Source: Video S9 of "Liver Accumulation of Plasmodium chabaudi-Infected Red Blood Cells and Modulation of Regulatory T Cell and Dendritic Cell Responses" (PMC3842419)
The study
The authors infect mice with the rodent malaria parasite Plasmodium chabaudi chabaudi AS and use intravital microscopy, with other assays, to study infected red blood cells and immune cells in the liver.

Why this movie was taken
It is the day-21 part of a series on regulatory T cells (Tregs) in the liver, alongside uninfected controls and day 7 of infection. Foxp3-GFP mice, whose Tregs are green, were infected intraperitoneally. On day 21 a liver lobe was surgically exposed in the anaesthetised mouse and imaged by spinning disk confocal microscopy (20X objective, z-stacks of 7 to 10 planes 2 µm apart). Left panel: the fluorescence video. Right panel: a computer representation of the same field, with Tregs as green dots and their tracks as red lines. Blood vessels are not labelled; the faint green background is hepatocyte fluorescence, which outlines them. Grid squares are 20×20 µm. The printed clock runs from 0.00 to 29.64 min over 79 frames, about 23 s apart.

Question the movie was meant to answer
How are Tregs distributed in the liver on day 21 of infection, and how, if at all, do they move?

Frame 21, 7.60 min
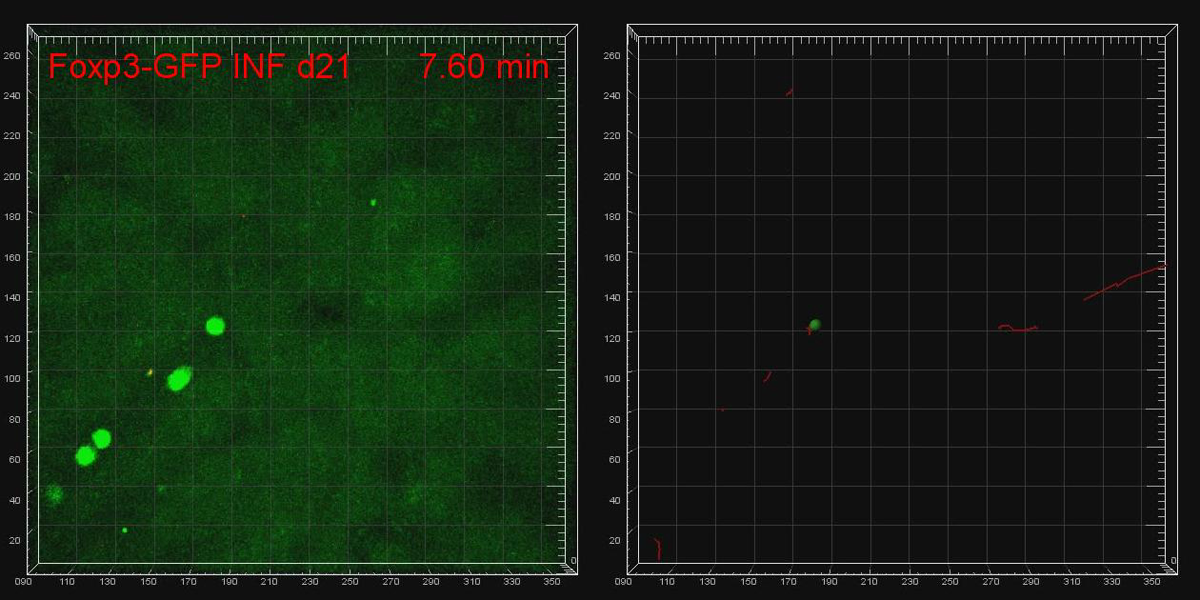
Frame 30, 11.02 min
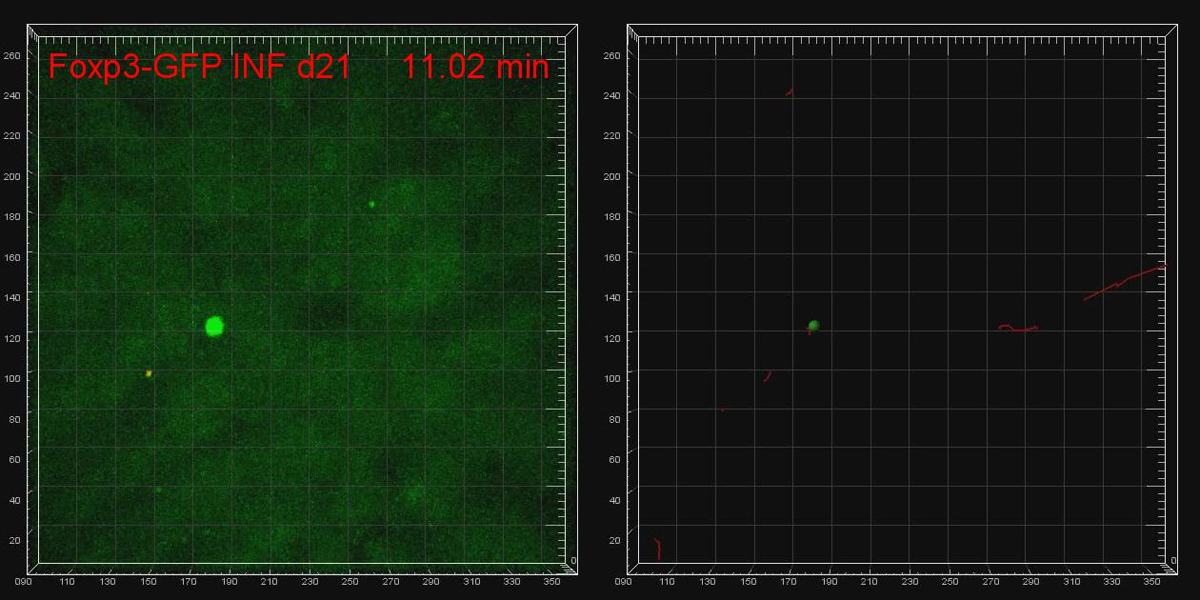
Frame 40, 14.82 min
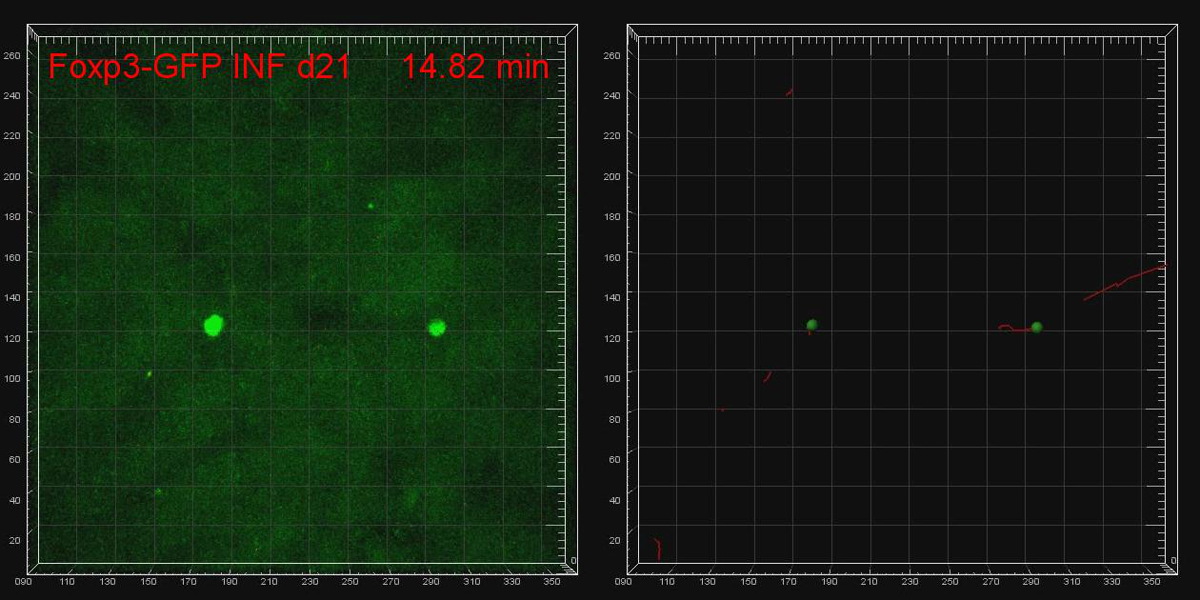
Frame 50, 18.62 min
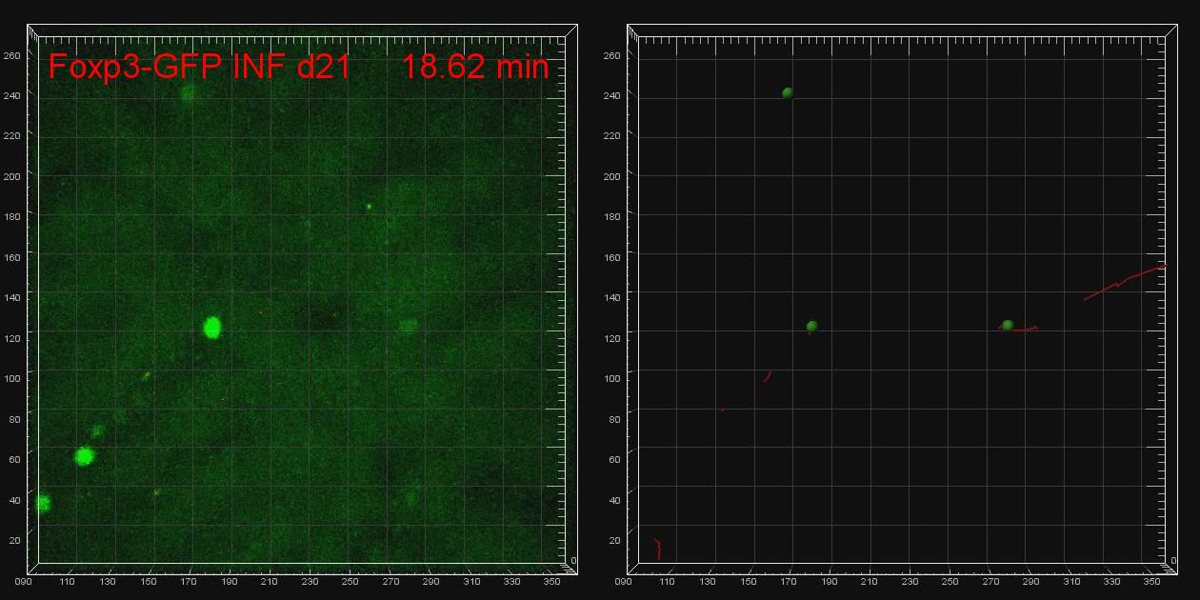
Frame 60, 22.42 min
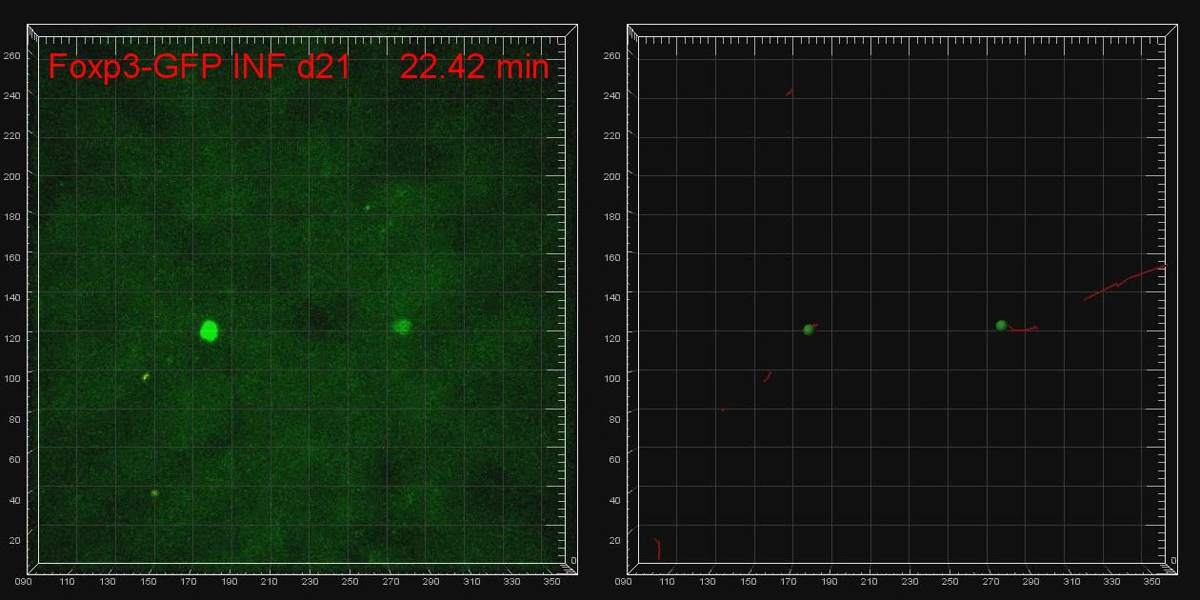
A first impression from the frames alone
Two separate Treg passages, 11 min apart, are caught at nearly the same points along one route. Seen: measured from the first Treg, the 7.60 min row has bodies at about 33, 80, 92 and 117 µm. The second passage (18.62-19.00 min) has bodies at about 35, 77, 89 and 121 µm, so all four agree within roughly one cell radius, even though the tissue drifted only a few µm. The notes recorded a shared route but not shared positions. Inference: if each row is one cell sampled at successive z-planes, random sampling of a smoothly flowing cell should not give the same places twice. The repeat suggests fixed pause points, such as a narrowing, a bulging endothelial nucleus, a Kupffer cell or an adhesive patch, with fast hops between them. The vessel may instead enter the imaged depth only at those points, or the match may be chance, since there are only two passages and the positions were read by eye.

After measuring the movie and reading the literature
Shared vessel route, fixed stopping points not shown
Two fluorescent immune cells apparently swept down the same small liver vessel 11 minutes apart and showed up near the same four places, but when all seven images from the second passage are counted only five lie near a place used in the first, which chance and sampling could produce.

Do Tregs going down one liver sinusoid pause at the same fixed points? The decisive test, separate z-planes with timing and a labelled vessel, cannot be run on this movie. What follows concerns two passages and a third arrival, in one vessel of one mouse.

Seen: frame 21 holds four bright round bodies in a line, ending at a Treg absent one frame earlier. Frame 50 holds five on the same line, and a cell then lingers nearer the Treg in frames 51 and 52. After correcting 2-3 µm of drift, the four pairs the reader named agree within 2-6 µm, less than a cell diameter.

But the reader missed two fainter bodies. They are absent at the same tissue places in frame 21, where the same detector finds the bright ones. So 5 of 7 second-passage images lie near a first-passage place, and 2 of 7 lie 18-19 µm away. Within frame 50 it is 3 of 5. A third cell arrested at about 60 µm, which is not a first-passage place.

Three consecutive frame-50 steps are near-equal, 13.2-14.6 µm, as steady motion would give. Against that reading, the first frame-50 step is 32 µm and the frame-21 steps are 26, 12 and 50 µm, so stop-and-go in the first passage is not excluded.

Chance tests are borderline. The chosen four pairs give p of about 0.003. All seven bodies give 0.055-0.11 for the mean and 0.02-0.05 for the worst pair; frame 50 alone gives 0.26 or more; dropping any first-passage body gives 0.09-0.13. All are post hoc on non-independent positions.

Inferred, about 70%: each row is one cell seen at successive z-planes, and the match is mostly sampling coincidence. A train of cells remains possible. A slow place 30-35 µm before the first Treg is the best surviving novel idea: an elongated body there in frame 21 and a lingering cell in frames 51-52. The second cell may simply have queued behind the first.

The paper reports circulation with occasional pauses in controls and similar day-21 behaviour, and plots track length. Its tracks omit the rows. The nearest opened paper already describes round liver CD8 cells that either sit or pass at bloodstream speed. Neither other Treg movie (0 of 2) shows a matched repeat, but passages there are too few to test it. The shared route is real; fixed stopping points are not shown.

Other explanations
1. Four fixed pause points with fast hops (the reader's inference): about 5%. For: 4 of 4 frame-21 places are revisited within 6 µm; worst-pair p 0.02-0.05; uneven frame-21 steps. Against: 2 of 7 second-passage bodies fall elsewhere; the third cell's arrest site is none of the four; near-equal steps in frame 50. If 60-65 µm is called a fifth point (third cell plus one frame-50 body), that agreement is expected by chance about half the time (0.48).

2. One slow place about 30-35 µm before the first Treg: about 12%. For: 2 of 2 passages give a sign there, a lingering cell in frames 51-52 and a double-looking body in frame 21. Against: the frame-21 shape may be one stretched cell; the second cell may have queued behind the first, lodged 30 µm ahead; the third cell never reached it.

3. Each row is a train of several Tregs: about 8%. Against: rows vanish by the next frame, Tregs are rare here, brightness is graded. Without plane data it stays open.

4. The vessel is in focus only at those places: about 4%. Against: the body at 83/79 µm peaks at 187 in frame 21 and 60 in frame 50, though these two are 5.9 µm apart; the 60-µm place is dim in frame 50 and bright in frame 62.

5. Display artefact or repeated frame: about 1%. Positions differ between rows while specks and arrested cells persist.

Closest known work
Nearest: PMC3743839 (opened). CD8 T cells in naive mouse liver are rounded and either stay still in sinusoids or move at bloodstream velocity. Same: round cells that pass fast or sit. Differs: CD8 cells, and no repeated places in the passages read. What would be left as new is repeated stopping of Tregs at the same points, which this movie does not establish.

PMC7527534 (opened): review; effector CD8 cells dock on platelets in sinusoids, rounded memory cells move freely with brief contacts.
PMC5958313 (opened): T-cell arrest near Listeria foci; no fixed stops in the passages read.
PMC8962364 (opened): brain capillary segments that stall again after two weeks, so recurrent stalling at one segment is a known idea in another organ.
PMC3842419: source, opened.
PMC1073691 (NKT patrolling): not openable.
Ten searches used; none listed a paper on repeated Treg pause points in a sinusoid.

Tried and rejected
- Four fixed points: not supported once all bodies are counted.
- In focus only at those points: unlikely on brightness.
- Faint frame-50 bodies as noise: rejected. Off-route controls and the same places in frame 21 are near background. At those two places frames 62, 63 and 76 scored higher than frame 50, which I read as halo and jitter of the nearby third cell (frame 76 pictured).
- Constant speed throughout: not supported; frame-21 steps and the first frame-50 step differ.
- First two-disc fit failed, replaced by a grid search.
- Repeats in Videos S4 and S5: none.
- Not possible: z-plane positions, plane timing, labelled vessel or Kupffer cells.

